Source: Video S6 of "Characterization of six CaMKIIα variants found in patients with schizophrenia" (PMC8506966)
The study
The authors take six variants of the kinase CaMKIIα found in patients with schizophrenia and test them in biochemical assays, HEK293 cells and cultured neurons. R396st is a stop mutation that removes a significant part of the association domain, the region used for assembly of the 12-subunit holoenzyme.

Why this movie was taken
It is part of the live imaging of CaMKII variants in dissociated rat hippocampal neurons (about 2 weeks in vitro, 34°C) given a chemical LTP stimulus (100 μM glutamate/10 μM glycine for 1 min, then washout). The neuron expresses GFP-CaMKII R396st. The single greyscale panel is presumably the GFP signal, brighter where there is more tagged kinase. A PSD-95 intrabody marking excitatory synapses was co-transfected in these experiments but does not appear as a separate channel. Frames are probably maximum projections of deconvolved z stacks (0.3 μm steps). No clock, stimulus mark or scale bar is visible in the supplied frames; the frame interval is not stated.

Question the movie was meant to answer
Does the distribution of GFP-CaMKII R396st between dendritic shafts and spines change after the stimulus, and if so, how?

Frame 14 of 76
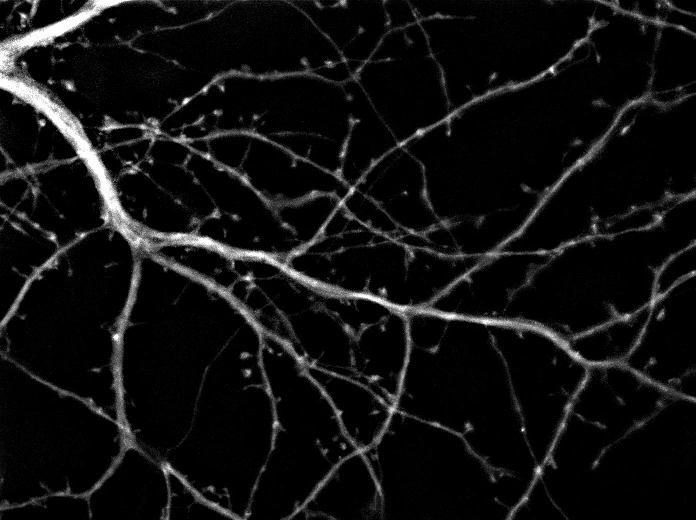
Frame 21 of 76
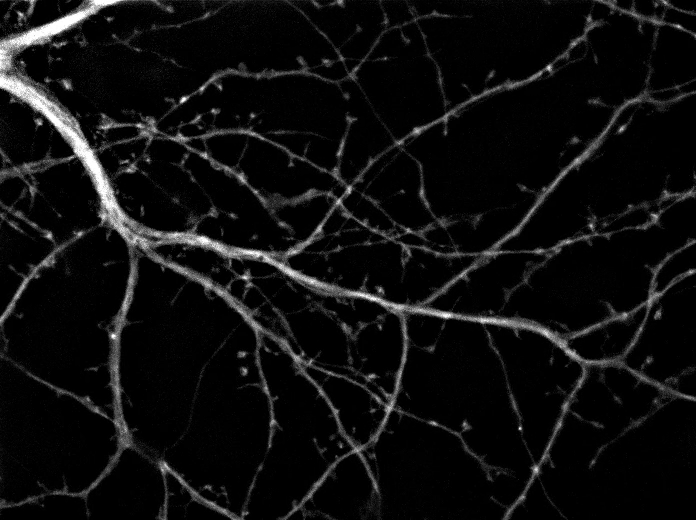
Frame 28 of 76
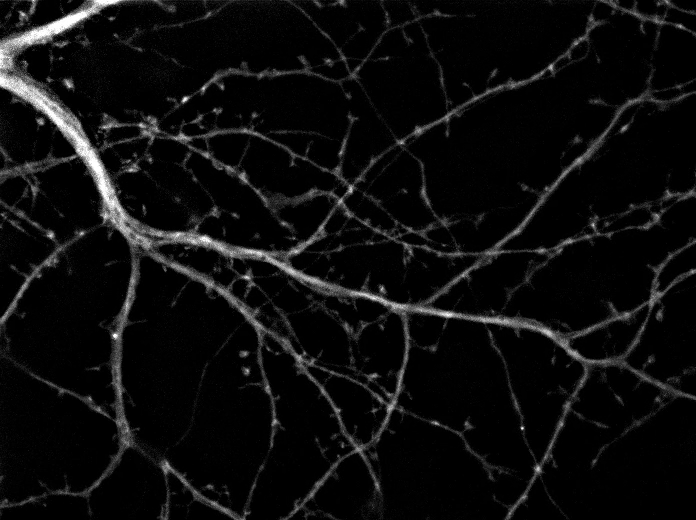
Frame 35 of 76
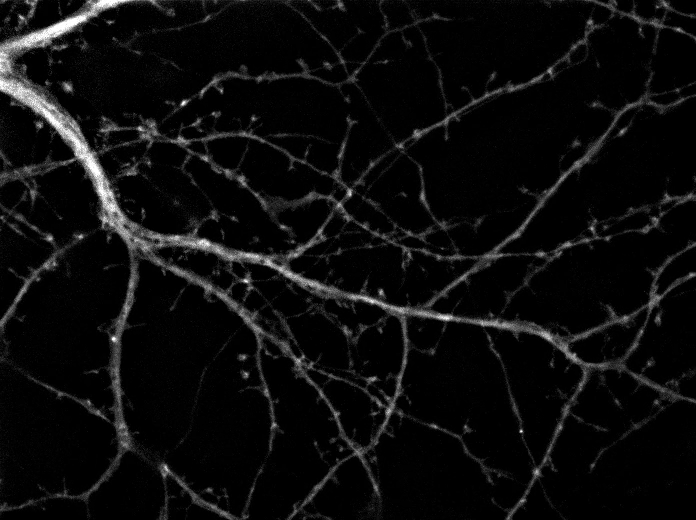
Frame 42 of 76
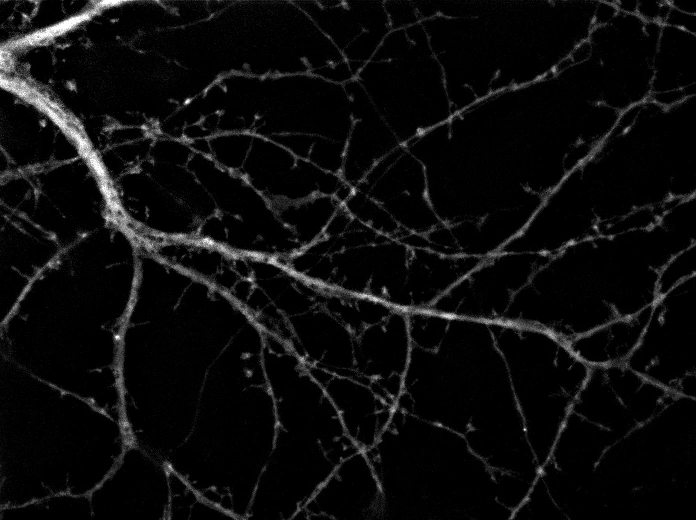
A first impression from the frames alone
Stress-like structural changes occur while the truncated kinase neither enters spines nor clusters. Seen: spines and shafts fade together, with no coordinated spine gain and no new field of shaft puncta, while the neuron develops dendritic swellings and kinase-free gaps. Established: strong NMDA receptor activation normally moves wild-type CaMKII to synapses and, under heavy Ca2+ load, into clusters; dendritic beading can follow the same overactivation. Inference: the structural changes could act as an internal sign that the cell did receive a Ca2+ load. The kinase's failure to redistribute would then reflect loss of the association domain, not a missing stimulus. The stimulus is unmarked, so phototoxicity or poor health could also cause the injury.

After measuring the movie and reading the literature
Truncated kinase stays put while dendrites bead
In the one neuron filmed, a truncated form of the kinase CaMKII dimmed about equally in spines and dendrites and formed no clusters while some thin branches became beaded, but nothing in the movie shows whether the glutamate stimulus caused the beading.

CaMKII normally works as a 12-subunit assembly that gathers at synapses after strong NMDA receptor activation. R396st lacks much of the assembly domain. The first reader saw it neither enter spines nor cluster while the dendrites looked injured, and took the injury as a possible sign that the stimulus had arrived.

The missing tests come first. The movie has no stimulus mark, calcium signal, volume marker or unstimulated neuron, and there is one R396st neuron. The cause of the injury cannot be settled from it.

The kinase part of the observation holds. The file has 11 distinct views. In 110 protrusions, spine and shaft signal both fall to slightly under half and the median spine/shaft ratio ends at 1.01 of its start (95% CI 0.94-1.11); single spines vary, 32 rising and 25 falling clearly. In the one wild-type neuron the same code finds a two-fold rise, with 54 of 77 spines rising. Small compact shaft puncta go from 20 to 189 in wild type but only 4 to 7 in R396st, where noise alone gives 4-6.

The structural part holds only in part. By the last view 19 of 32 branch segments are clearly more beaded, against at most 1 in noise copies; 3 become smoother. The beads are larger than wild-type clusters, so I read them as swellings. Dark gaps in the thick dendrite are visible, but many were present from the start, and their rounding does not reliably exceed noise.

The interpretation is partly supported. The signal drops abruptly at view 3 and most beading follows, while wild type shows a similar drop just as its clusters appear. That suits a delivered stimulus, but rests on one flat interval, and phototoxicity remains possible.

The paper already reports the central negative across cells, with a second truncation, in its text, Figure 5 and video legend. I found no mention of beading in the parts read, though the R396st post-stimulus crop looks mottled. Glutamate-driven beading is well known. The nearest result, a later preprint, finds that truncated monomers stay put while full-length monomers move, which points to the missing hub domain rather than missing assembly. Some NMDA-injured neurons with a full-length sensor also fade and swell, so one stressed cell cannot assign the failure to the mutation.

What remains new is small: one R396st neuron in which dendrites bead without kinase clusters.

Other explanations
1. Phototoxicity or poor health caused the beading (about 30%). For: progressive, no recovery, about 50% fade. Against: flat first interval, abrupt step.
2. No effective stimulus in this cell (about 10%). Against: the step at view 3. Not excluded.
3. Noise, dimming or focus made the beading (<5%). Against: 0-1/32 segments in noise copies versus 19/32; late focus measure 0.15-0.17 versus 0.13-0.14 at start. For the dark gaps, however, this rival stays open (about 50%).
4. Beads are kinase clusters (about 5%). Against: all 15 measured are larger than the WT IQR, and they develop at existing thickenings.
5. A small spine gain hidden by spine shrinkage (about 10%). Needs a volume marker. 32/110 spines do rise >1.3x, nearly balanced by 25/110 that fall.
6. Injury, not truncation, blocks movement (about 8%). Some injured neurons with a holoenzyme sensor also fade in spines and shafts; the paper's other R396st and 316 cells argue against.
Cause of the fade (bleaching, dilution, acid quenching, leakage) is unresolved.

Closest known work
Nearest: PMC12236485 (opened, passages). Same cLTP type in hippocampal neurons: the truncated monomer (317stop) does not accumulate, the full-length monomer does. Differs: other truncation, endogenous CaMKII knocked down, 5 min time course; no beading in the passages read.
PMC8506966 (source, opened): same negative for R396st; no structural comment found.
PMC4368532 (opened, passages). NMDA insult in slices: a CaMKII sensor moves to spines and clusters in most cells; in groups III and IV (4/16) cells swell or shrink, and in group III the sensor fades in spines and shafts. Full-length sensor, so fade plus swelling is not specific to truncation.
PMC12502544 (opened, passages). Excess glutamate receptor activation causes dendritic beading with high Ca2+ in beads; no CaMKII variant.
PMC9558009 (opened, passages). NMDA swells soma and adjacent dendrite and reorganises actin.
Left as new: only that, in one R396st neuron, beading proceeds without shaft clusters.

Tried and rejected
Size-blind puncta counting (rises 325 to 419 in R396st; replaced by compact puncta with a noise control). First hole-density measure (flat, saturation-affected). Round-void count (4 to 8-10, but does not reliably clear the noise limit of 9 from view 4). WT as beading control (clusters raise CV). Two of three hand-traced branches (one unchanged, one path jumped). Acid quenching as cause of the fade (no direct test found).

